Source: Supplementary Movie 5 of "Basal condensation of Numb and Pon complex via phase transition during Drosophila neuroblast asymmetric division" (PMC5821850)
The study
The authors examine how the Drosophila cell fate determinant Numb and its adaptor Pon bind each other, using purified proteins, cultured cells and dividing larval neuroblasts.

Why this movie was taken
It is a photobleaching (FRAP) experiment on purified proteins in vitro; there are no cells. Pon A1B3 (the N-terminal part of Pon, residues 1-228; 100 µM) was mixed with Numb PTB (the PTB domain of Numb; 300 µM) at room temperature. Red is Cy3 dye attached to Numb PTB; Pon is not shown in a separate colour. The red round bodies are droplets in this mixture and the dark area is the surrounding solution. Cy3 was bleached with a 561-nm laser on a Leica SP8 confocal microscope. Single panel. The clock at top left runs from 00:00:00 to 00:01:16, read here as hours:minutes:seconds (about 76 s, 45 frames). Which droplet or region was bleached, and at which frame, is not stated. No scale bar is visible.

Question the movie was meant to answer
How does the Cy3-Numb PTB signal behave over time after photobleaching?

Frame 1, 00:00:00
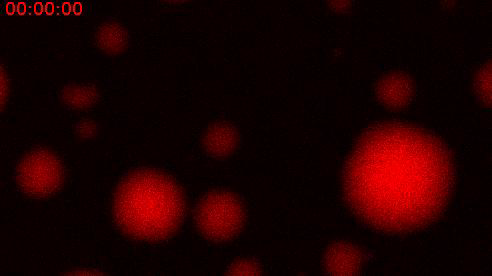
Numb PTB and the Pon fragment have condensed together into protein-rich droplets, and each droplet holds far more Cy3-Numb PTB than the nearly dark solution around it. Pon is not visible here, but it is presumably the partner holding the network together. Other work reports that the PTB domain recognises repeated motifs in Pon's N-terminal region in a non-canonical way, and that neither protein forms droplets alone (PMC8508713). Many weak, reversible contacts of this kind can cross-link proteins into a dense liquid phase, probably with each PTB domain able to hold more than one Pon motif. In dividing neuroblasts, Pon helps concentrate Numb in a basal cortical crescent, so the droplets are a stripped-down model of that clustering.

The experiment asks whether Numb PTB is mobile within this phase. Bleaching destroys Cy3 fluorescence but leaves the protein in place, so lasting signal can return only if unbleached Numb PTB moves in, from elsewhere in the droplet or from solution. A solid aggregate should stay mostly dark.

At this point no droplet shows a bleached hole or sudden loss, so this is probably the pre-bleach state. The rounded outlines suggest surface tension acting on a liquid, and one elongated body may be two droplets touching or merging. The dimmer small droplets may simply put less material in the optical section, rather than being less concentrated.

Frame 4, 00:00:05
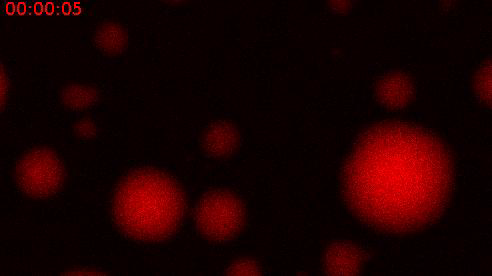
The Numb PTB-Pon droplets hold steady over these five seconds, and none shows the sudden, local loss of Cy3 that a bleach would cause, so this still looks like the pre-bleach baseline. Numb PTB stays strongly partitioned into the dense phase, and the droplets keep their sizes and positions with no visible fusion. A steady outline does not mean the molecules inside are still: Numb PTB could be exchanging rapidly without changing the pattern, because every molecule carrying Cy3 looks alike until some are bleached.

The droplets dim slightly and together, most noticeably in the largest one. Mild bleaching by the imaging scans probably explains this better than protein leaving, since the surrounding solution does not brighten and the droplets do not shrink.

The elongated body has not rounded up, so merging remains unsupported; it may be two neighbouring droplets in contact or overlapping in depth, or one relaxing too slowly to see.

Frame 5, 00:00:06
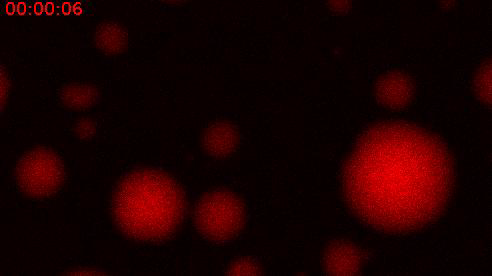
The Numb PTB-Pon droplets keep their outlines and places over this second, and none shows a bleached spot or abrupt loss, so the system still appears to be at its pre-bleach baseline. The largest droplet fades again, by about 3%, continuing the slow loss seen since the start, about 13% in six seconds. That steady loss is most simply scan bleaching of Cy3 and is not evidence that Numb PTB is leaving, because the droplet does not shrink and the solution does not brighten.

This stability of form shows only that the dense phase persists on this timescale. It fits a liquid whose molecules constantly bind, release and swap places, but it would equally fit a gel or solid. Telling them apart still needs a marked population, which the bleach should create.

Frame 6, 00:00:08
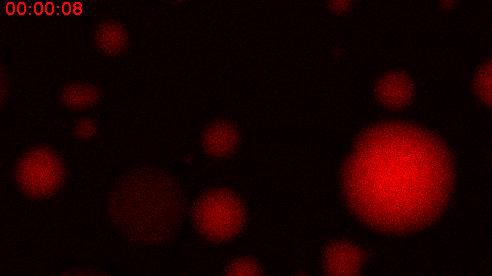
The bleach has now marked one population of Numb PTB: the second-largest droplet abruptly loses about 80% of the Cy3 signal at its centre, while its close neighbours and the largest droplet stay bright. The droplet has not dissolved. It persists as a faint disc of about the same size and position, so its Numb PTB and Pon are presumably still condensed there, with most of the dye destroyed.

Loss reaches across the whole droplet, slightly deeper at the centre than toward the edge, leaving no large bright reservoir in this plane. Unbleached Numb PTB must therefore come from the surrounding solution, which neighbouring droplets can replenish, or from less-bleached material above or below the focal plane. Recovery will test mainly exchange across the droplet boundary if the whole depth was bleached. Slow recovery would not by itself mean a solid, because the dilute solution may limit supply.

The remaining glow probably reflects incomplete bleaching, though some early exchange is possible. No bright rim is evident. Three droplets cut off at the field edges lose about half to two-thirds of their signal at the same moment. Other droplets, including some also cut by an edge, do not dim, so a field-wide focus change is unlikely and these three were probably bleached too.

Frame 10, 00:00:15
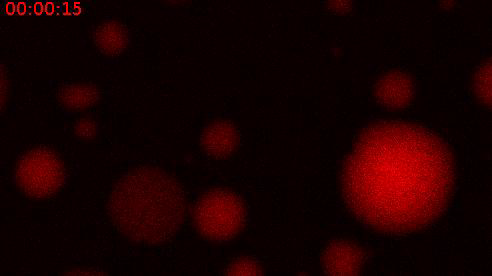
Fluorescent Numb PTB is starting to repopulate the bleached droplet. Its central signal climbs by about half over these seven seconds, while the unbleached droplets fade slightly, so a general brightening of the image cannot explain the rise. Destroyed Cy3 does not regenerate, so intact labelled molecules are probably entering as bleached ones leave, which requires Numb PTB-Pon contacts that break and re-form within seconds. Some Cy3 recovering from a reversible dark state could contribute.

The signal returns across the whole disc with no separate bright rim, but not quite evenly: the outer part has regained about a quarter of what it lost, the centre nearer an eighth. That lead fits entry across the boundary followed by mixing inward, though thinner edges and blur make it tentative. Less-bleached material above or below the focal plane could also be feeding the disc.

The droplet keeps its size and does not fuse with its close neighbour, so recovery reflects molecular exchange rather than merging. The three droplets bleached at the field edges are also regaining signal, so the return is not peculiar to one droplet. It is still far from complete.

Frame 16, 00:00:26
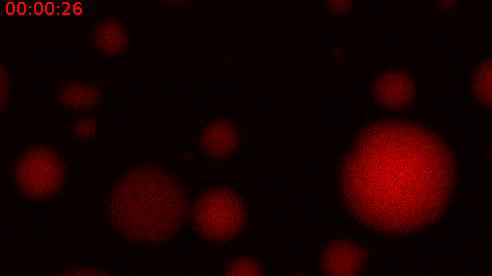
The bleached droplet keeps taking in fluorescent Numb PTB: its central signal rises by about another quarter over these 11 seconds, from 45% to 58% of the brightness of its close neighbour. The largest droplet dims by about a tenth over the same period, probably because scanning keeps destroying Cy3, so the visible rise understates the likely influx. The continued gain makes a brief recovery of Cy3 from a dark state less likely as the whole explanation.

The outer part of the droplet stays ahead of the centre in the share of lost signal it has regained. That fits supply across the boundary with mixing that is not instantaneous, but the edges of the unbleached largest droplet also hold their signal better than its centre, so part of the difference may not come from the bleach.

Supply may be slow for so large a droplet, which needs many new labelled molecules from a much dimmer solution. Incomplete recovery therefore cannot yet be read as an immobile fraction. The bleached droplets at the field edges also keep brightening. The close neighbour stays separate and shows no obvious extra loss, giving no sign of direct transfer between the two.

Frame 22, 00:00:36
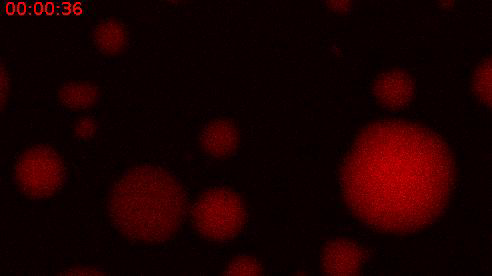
The bleached droplet is still exchanging Numb PTB: its central signal gains about another tenth over these 10 seconds, well above the frame-to-frame flicker, and reaches about two-thirds of its close neighbour's brightness. The gain is smaller than in the previous interval, so recovery is slowing but has not stopped. The contrast with the largest droplet also narrows because that one dims by about 5%, probably through scan bleaching, which had begun before the bleach pulse.

The slowing has at least two readings. Labelled Numb PTB may be arriving through a limited supply while the scans destroy some of it, so the signal creeps toward a balance of the two. Alternatively, some Numb PTB may be held in longer-lived, multivalent contacts with Pon. The frames cannot separate these without correcting for bleaching.

The largest droplet fades more than the smaller ones. Small droplets may refresh faster from solution because they have more surface per volume, but other size effects could contribute. No droplets merge, so there is still no transfer by fusion.

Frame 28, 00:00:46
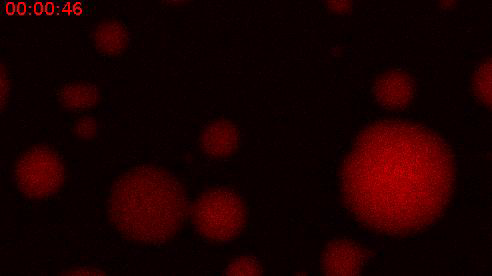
The bleached droplet gains a little more fluorescent Numb PTB over these 10 seconds, about 5% at its centre, a small rise but clearly beyond frame-to-frame flicker. It remains dimmer than its close neighbour, at about 72% of that droplet's brightness 38 seconds after the pulse. The largest droplet fades by about another 5%, so some of the narrowing contrast is again probably scan bleaching. Exchange is probably continuing with arrivals partly offset by dye loss; the frames do not show a plateau or establish an immobile fraction.

The bleached droplet is no brighter on the side facing its close neighbour, and the neighbour shows no dim side facing it, so there is no sign of a direct bridge carrying Numb PTB between them. The two have not fused, and the elongated body has not rounded up. If that body is a single droplet or a merging pair, its material is probably viscous or held by the coverslip; two separate droplets would also look this way. Molecules can swap places well before a whole droplet changes shape.

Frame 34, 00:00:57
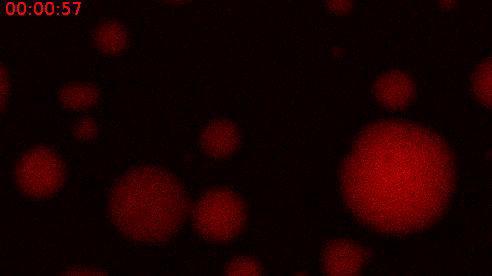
Numb PTB is probably still entering the bleached droplet: its central signal rises by about 4% over these 11 seconds, a slow gain but one that stands above the flicker between frames. The largest droplet fades by a similar fraction over the same period, most likely through scan bleaching. Scanning should remove a similar fraction of the intact Cy3 in the bleached droplet, so a net rise there means that fresh labelled Numb PTB more than replaces those losses. That favours continuing exchange over a pool that has stopped moving.

Forty-nine seconds after the pulse, this droplet has about 77% of its close neighbour's brightness, although before the bleach it was the brighter of the two, so replacement is incomplete. Supply through the solution and long-lived Pon contacts both remain possible limits. How much free Numb PTB the solution holds is unclear: Numb PTB was added at three times the molar concentration of the Pon fragment, but each Pon fragment probably offers several binding motifs, and a modest free pool could look dark here.

No droplets fuse or visibly change shape.

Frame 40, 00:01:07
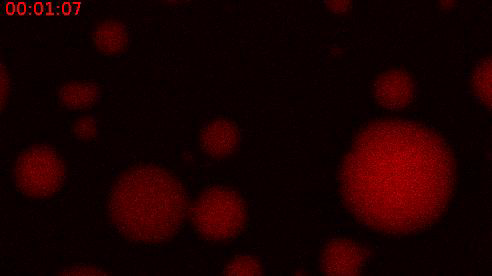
The droplets approach a slow balance over these 10 seconds. The bleached droplet's central signal rises by only about 2%, a gain barely resolved from flicker, while the largest droplet fades by about 3%. About 59 seconds after the pulse, the bleached droplet has about four-fifths of its close neighbour's brightness, partly because that neighbour has itself dimmed. Influx of intact Numb PTB may be almost cancelling dye loss from scanning, but a slowly exchanging fraction bound to Pon would look much the same.

Exchange could add a little to the fading of the largest droplet, because dark Numb PTB leaving the bleached droplet can enter others and displace labelled molecules. Scanning probably dominates, since that fading began before the pulse.

Faint signal lies in the narrow gap between the bleached droplet and its neighbour. It was already there before the bleach and exceeds what blur from the two edges should give, so a tiny droplet or thin neck is possible. Both droplets keep their outlines, so they have not fused.

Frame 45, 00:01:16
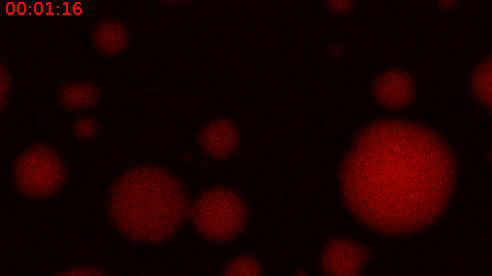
The Numb PTB-Pon droplets change little over these last nine seconds. The bleached droplet shows no clear gain beyond flicker, while the largest droplet still fades, by about 3%.

About 68 seconds after the pulse, the bleached droplet holds more than twice the fluorescent Numb PTB signal it had just after bleaching, but less than half its pre-bleach brightness at the centre. It remains dimmer than its close neighbour, at about 83%. Half of the visible gain came within about 13 seconds of the pulse, then it slowed. At least part of the Numb PTB therefore probably exchanges while the condensed phase persists, as expected if individual Pon contacts are reversible but collectively hold the droplet together. The incomplete return could reflect slow supply, continued dye loss or long-lived binding, so it does not measure an immobile fraction.

If Numb behaves likewise in neuroblasts, its crescent could stay concentrated while its molecules turn over. Other work reports that Numb and Pon in condensates exchange at a rate similar to that in the crescent (PMC8508713), but this movie cannot show that.

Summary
Numb PTB and the Pon fragment form a dense phase, probably because several reversible contacts cross-link them into droplets. From 00:00:00 to 00:00:06, Cy3-Numb PTB stays concentrated in these droplets, although they fade by about a tenth. By 00:00:08, the bleach has destroyed about 80% of the Cy3 signal at the centre of the second-largest droplet, which persists at about the same size and place. Three droplets cut off by the field edges lose signal at the same moment and were probably bleached too. Fluorescent Numb PTB then returns, visibly by 00:00:15 and still clearly rising through 00:00:36. The gain continues more slowly to about 00:01:07 and is not resolved after that. At 00:01:16 the main bleached droplet has about 83% of the brightness of its close neighbour, having outshone it before the bleach. The largest droplet keeps fading, probably through scan bleaching.

The simplest reading is that Numb PTB molecules leave and enter while the condensate survives. Intact molecules may come from solution, resupplied by other droplets, or from less-bleached material above or below the focal plane. The outer part of the droplet regains a larger share of its lost signal than the centre, which fits entry across the boundary but is not decisive, because unbleached edges also hold their signal better. No fusion is visible.

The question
After bleaching, the Cy3-Numb PTB signal recovers gradually but incompletely. It drops sharply between 00:00:06 and 00:00:08, then rises quickly at first and ever more slowly, with half of the visible gain made in about 13 seconds. By 68 seconds after the bleach, the centre has regained about a third of the signal it lost, or roughly half to three-fifths if the fading of unbleached droplets is used as a correction.

The movie answers clearly that signal returns, and partly whether Numb PTB is mobile. At least some of it probably exchanges, in line with other work describing rapid shuttling of both proteins (PMC8508713). The movie gives no reliable exchange rate or immobile fraction, because scan bleaching, limited supply, long-lived Pon binding and any early dye reactivation are not separated. It shows one whole bleached droplet and parts of three others, and does not measure Pon.

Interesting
First, the largest droplet loses about 40% of its central signal, mid-sized ones over a quarter and the smallest little more than a tenth, while droplet edges fade less than centres. Boundary exchange may refresh small droplets and rims faster, but slow spreading on the glass, a focus change or the display scale could contribute. Confidence is low to moderate. Test this by measuring unsaturated profiles across droplet sizes while varying scan dose, and by comparing whole-droplet with small-spot bleaching.

Second, the elongated body does not round up in 76 seconds. It could be viscous material, a coverslip-pinned droplet or two separate droplets. In the paper's fusion movie of the same protein pair, irregular bodies remain non-round for nearly ten minutes, so slow relaxation or pinning is plausible. Confidence in any one reading is low. Three-dimensional imaging, passivated glass and controlled droplet fusion would separate them.

Third, the three droplets at the left, lower and upper field edges dim at 00:00:08 and then recover gradually, while other droplets, including edge-cut ones, do not dim. That pattern favours additional bleached droplets over a focus shift or video artefact. The left one regains about 60% of its loss by the end and the other two appear to regain more, but only their margins are visible, so faster recovery than in the main droplet is uncertain. Confidence that they were bleached is moderate to high. Check the bleach mask, then bleach whole droplets of graded size.

